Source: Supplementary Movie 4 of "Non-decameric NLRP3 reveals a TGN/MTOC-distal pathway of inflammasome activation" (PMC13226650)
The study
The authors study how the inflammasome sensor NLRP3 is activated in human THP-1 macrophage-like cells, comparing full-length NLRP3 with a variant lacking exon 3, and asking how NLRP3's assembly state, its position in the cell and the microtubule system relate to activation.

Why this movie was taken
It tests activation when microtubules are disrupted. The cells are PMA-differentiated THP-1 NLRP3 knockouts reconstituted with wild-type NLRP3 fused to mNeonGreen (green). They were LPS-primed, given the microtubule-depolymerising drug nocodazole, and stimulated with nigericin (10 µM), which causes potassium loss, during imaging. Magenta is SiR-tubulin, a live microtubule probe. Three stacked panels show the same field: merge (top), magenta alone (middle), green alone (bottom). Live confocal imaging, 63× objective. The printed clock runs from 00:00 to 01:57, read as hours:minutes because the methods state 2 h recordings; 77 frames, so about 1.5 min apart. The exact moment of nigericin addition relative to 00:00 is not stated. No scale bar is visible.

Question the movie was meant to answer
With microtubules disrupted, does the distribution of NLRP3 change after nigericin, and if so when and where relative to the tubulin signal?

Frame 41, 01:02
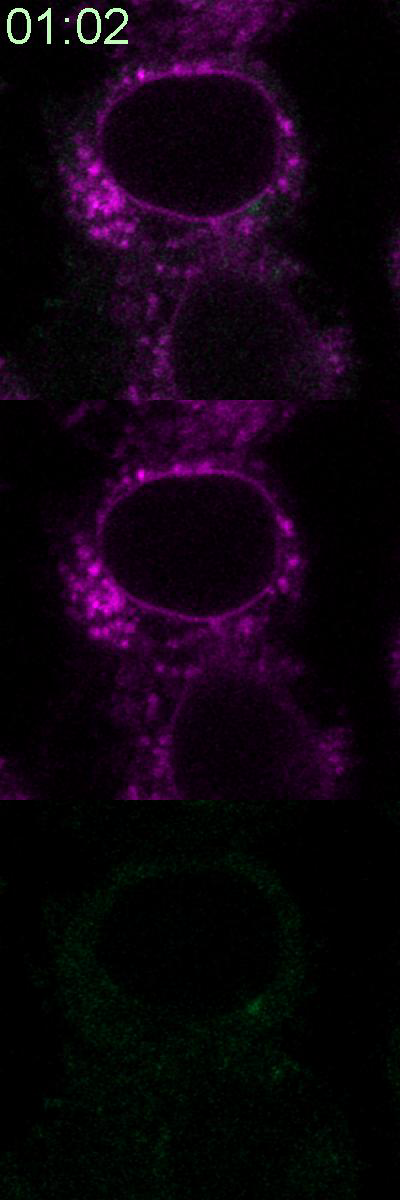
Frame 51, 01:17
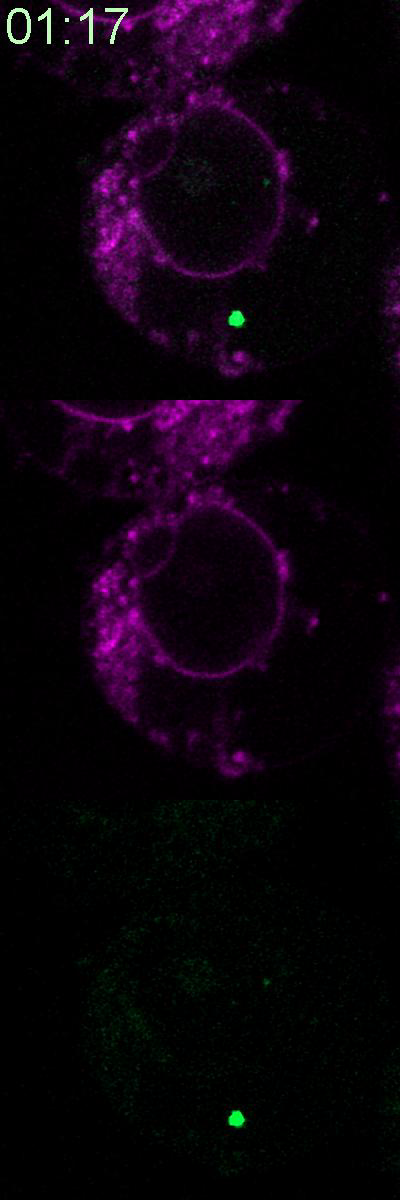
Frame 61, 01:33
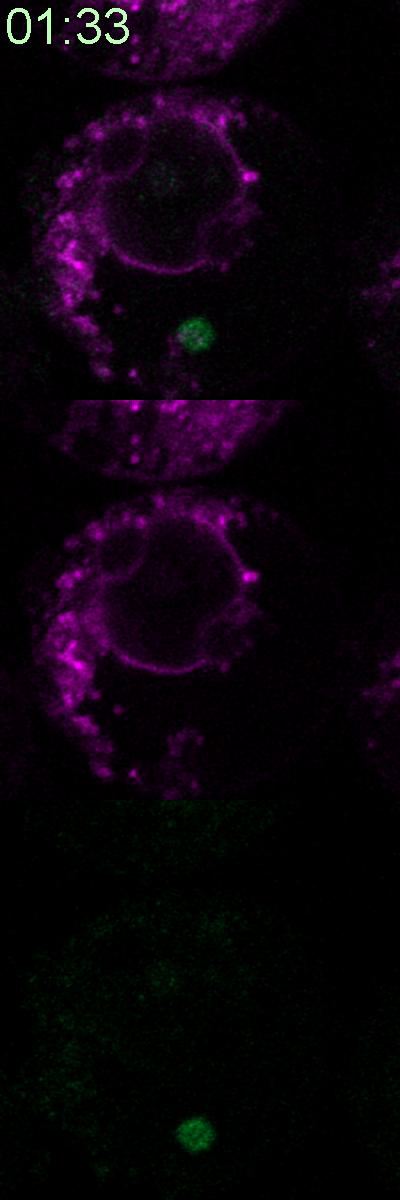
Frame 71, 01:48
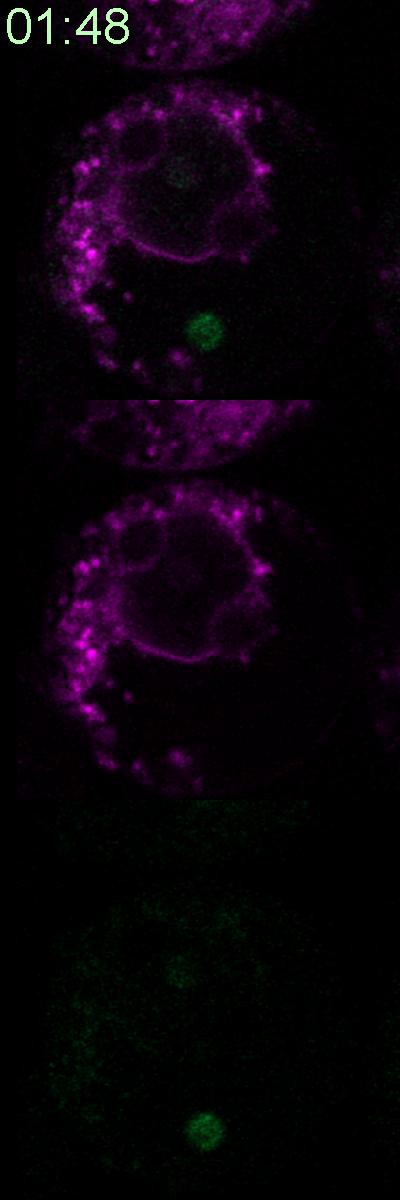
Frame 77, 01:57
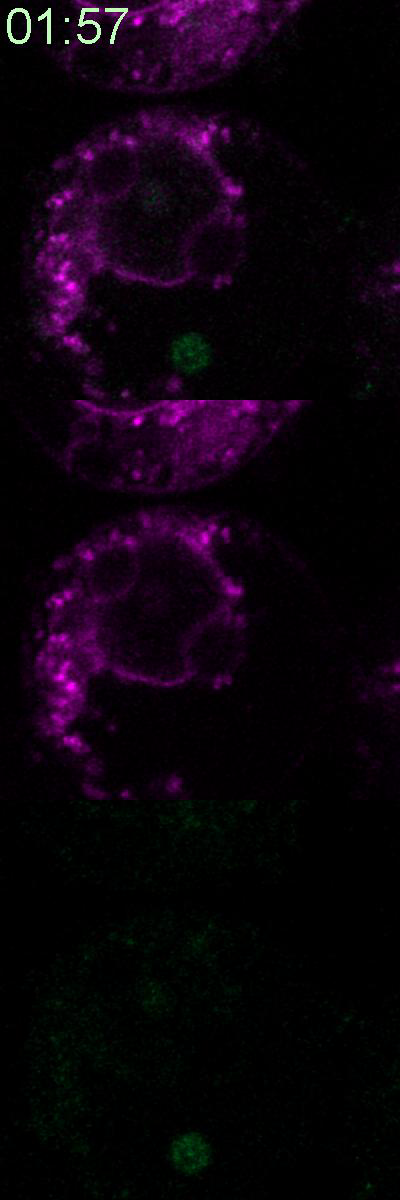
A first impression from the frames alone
Thin-walled pockets grow at the nuclear border after lysis-like emptying and indent the nucleus. Frames: the nuclear rim is a single smooth line at 01:03. By 01:06 a narrow crescent separates two SiR-labelled lines on one side. It widens to a lens at 01:09-01:12 and a rounded pocket by 01:15-01:23. Its outer wall continues the nuclear contour, while the wall shared with the nucleus becomes concave. A second pocket follows a similar course on the opposite side from about 01:26 and is clear by 01:46. The main nuclear compartment gets smaller over the same period. The notes treat these as stable vacuoles or lobes, but the staged growth from a thin crescent was not described. Inference: this could be the outer nuclear membrane peeling away as the perinuclear/ER space swells, a nuclear envelope bleb, or an ER-derived or endolysosomal vacuole pressed on the nucleus. Local delamination would be a late nuclear change that NLRP3 pyroptosis accounts seldom consider.

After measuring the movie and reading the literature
Sealed blisters grow on a dying macrophage's nucleus
In one inflammasome-activated macrophage that had burst open, two closed blisters appeared one after the other at the edge of the nucleus and pushed its border inward, while staying dark in the green signal that had by then entered the nucleus.

The identity of these structures cannot be settled here: there is no membrane, lamin or DNA marker and only one focal plane. What is seen is two pockets in one cell.

When this nocodazole-treated macrophage dies, its convoluted interior gives way within one or two frames to a large round nucleus outlined by a smooth SiR line (frames 40-42). Nuclear rounding and condensation around loss of membrane integrity are already described for pyroptotic macrophages (PMC6294780). What follows is less ordinary.

At frames 43-44 a second line separates from the rim on the granule-rich side. It opens through a crescent and a lens into a round pocket, from 481 to about 1,900 px2 in roughly 15 minutes, then stops growing. A second pocket appears on the opposite side around frames 56-58, hazy at first, and reaches 2,700 px2 by frame 76. Kymographs show one band becoming two: at pocket 1 the inner wall moves inward from a fixed outer band; at pocket 2 the walls move apart. The first reader's observation is right. The nucleus also shrinks away from the pockets, so they do not explain all of its loss of area.

The green channel supplies a further test. After lysis, green signal enters the dark nucleus and collects in a nucleolus-like spot. The grown pockets stay dark, at 0.5-0.8 grey levels against 2.4-3.6 in nucleoplasm, in 20 of 20 and 12 of 12 frames. That argues strongly against a nuclear lobe or open bleb, although exclusion was not resolvable when pocket 1 was born, and pocket 1 is no darker than emptied cytoplasm.

Swelling of the perinuclear space is favoured at about 45%, because pocket 1 is born flush with the envelope. A vacuole pressed on the nucleus would exclude green equally and stays close, about 35%; a dimmer inner wall and the granule-rich position leave it open. Entry of an existing structure into the focal plane, about 16%, is weakened by a bottom rim that stays sharp, but part of the rim turns oblique late.

The pockets were found in 1 of 2 followable cells here and in 0 of 3 other movies, whose nuclear rims are poorly labelled. Any link to nocodazole, nigericin or lysis itself is untested. The paper shows this cell in Fig 5B for its speck; the passages and legend read do not mention the pockets. Outer-membrane swelling is known in ER stress at nanometre scale (PMC10264389), so what is left as new is a live, micrometre-scale, post-lysis time course in one cell.

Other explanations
1. ER-derived or endolysosomal vacuole swelling against the nucleus: about 35%. For: pocket 1 is on the granule-rich side; a sealed green-negative lumen fits equally; pocket 2's outer wall moves outward; the inner wall differs in brightness from the bottom rim. Against: pocket 1 is born as a flush crescent, not a round body approaching the rim.
2. Pre-existing vacuole or fold entering the focal plane: about 16%. For: single plane, shrinking nuclear section including away from pockets, rim partly oblique after f56, pocket 2 hazy at first. Against: bottom rim 6-8 px wide throughout f46-76; nucleolus-like spot stays visible; pocket 1 grows over about 10 frames.
3. Nuclear lobe or bleb with nucleoplasm: about 3%. Against: green in grown pockets is several-fold below nucleoplasm.
4. Display, compression, splice or drift artefact: <1%. Walls are followed frame to frame after registration.

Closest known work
Nearest opened: PMC6294780 (passages): live pyroptotic mouse macrophages whose nuclei round up and condense around loss of membrane integrity. Same: nuclear rounding and shrinkage around lysis. Differs: no pocket or envelope separation in the passages read; Hoechst, not a rim label.
PMC10264389 (opened, passages): ER stress disassembles LINC complexes; the outer nuclear membrane swells, perinuclear space widening to about 120 nm. Same: outer membrane separation. Differs: living MEFs, reversible, nanometre scale, no lysis.
PMC10611922 (opened, passages): nuclei and other organelles retained in pyroptotic corpses; no nuclear shape change in the passages read.
PMC12847922 (opened, keyword passages): review of organelles in pyroptosis; no hit on nuclear-envelope swelling.
PMC10120328 (abstract seen, not opened): autosis, with convoluted nuclear membrane and dilated ER. From memory, unchecked: focal perinuclear-space ballooning is a late feature of autosis, and dilated envelopes occur in necrotic cells by electron microscopy.
Left as new: the live time course of micrometre-scale sealed pockets after lysis, in one cell.

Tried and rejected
- Nuclear lobe/bleb: disfavoured by green exclusion in grown pockets.
- Defocus as sole cause: bottom rim width is stable from f46, but a single plane leaves it open.
- Pockets as the cause of all nuclear shrinkage: rejected; bottom and lower-left radii fall too.
- A check inner-wall peaks before f48 locked onto outer granules (radius 100) and the upper-right peaks at f62-66 (88-92 px) are outliers; both discarded, kymograph used instead.
- Pocket 1 darker than emptied cytoplasm: not supported (12/20 frames).
- Cell outline diameter: viewed, not measured.
- Top cell: dark round compartments near the frame edge, too cropped to count as a repeat.

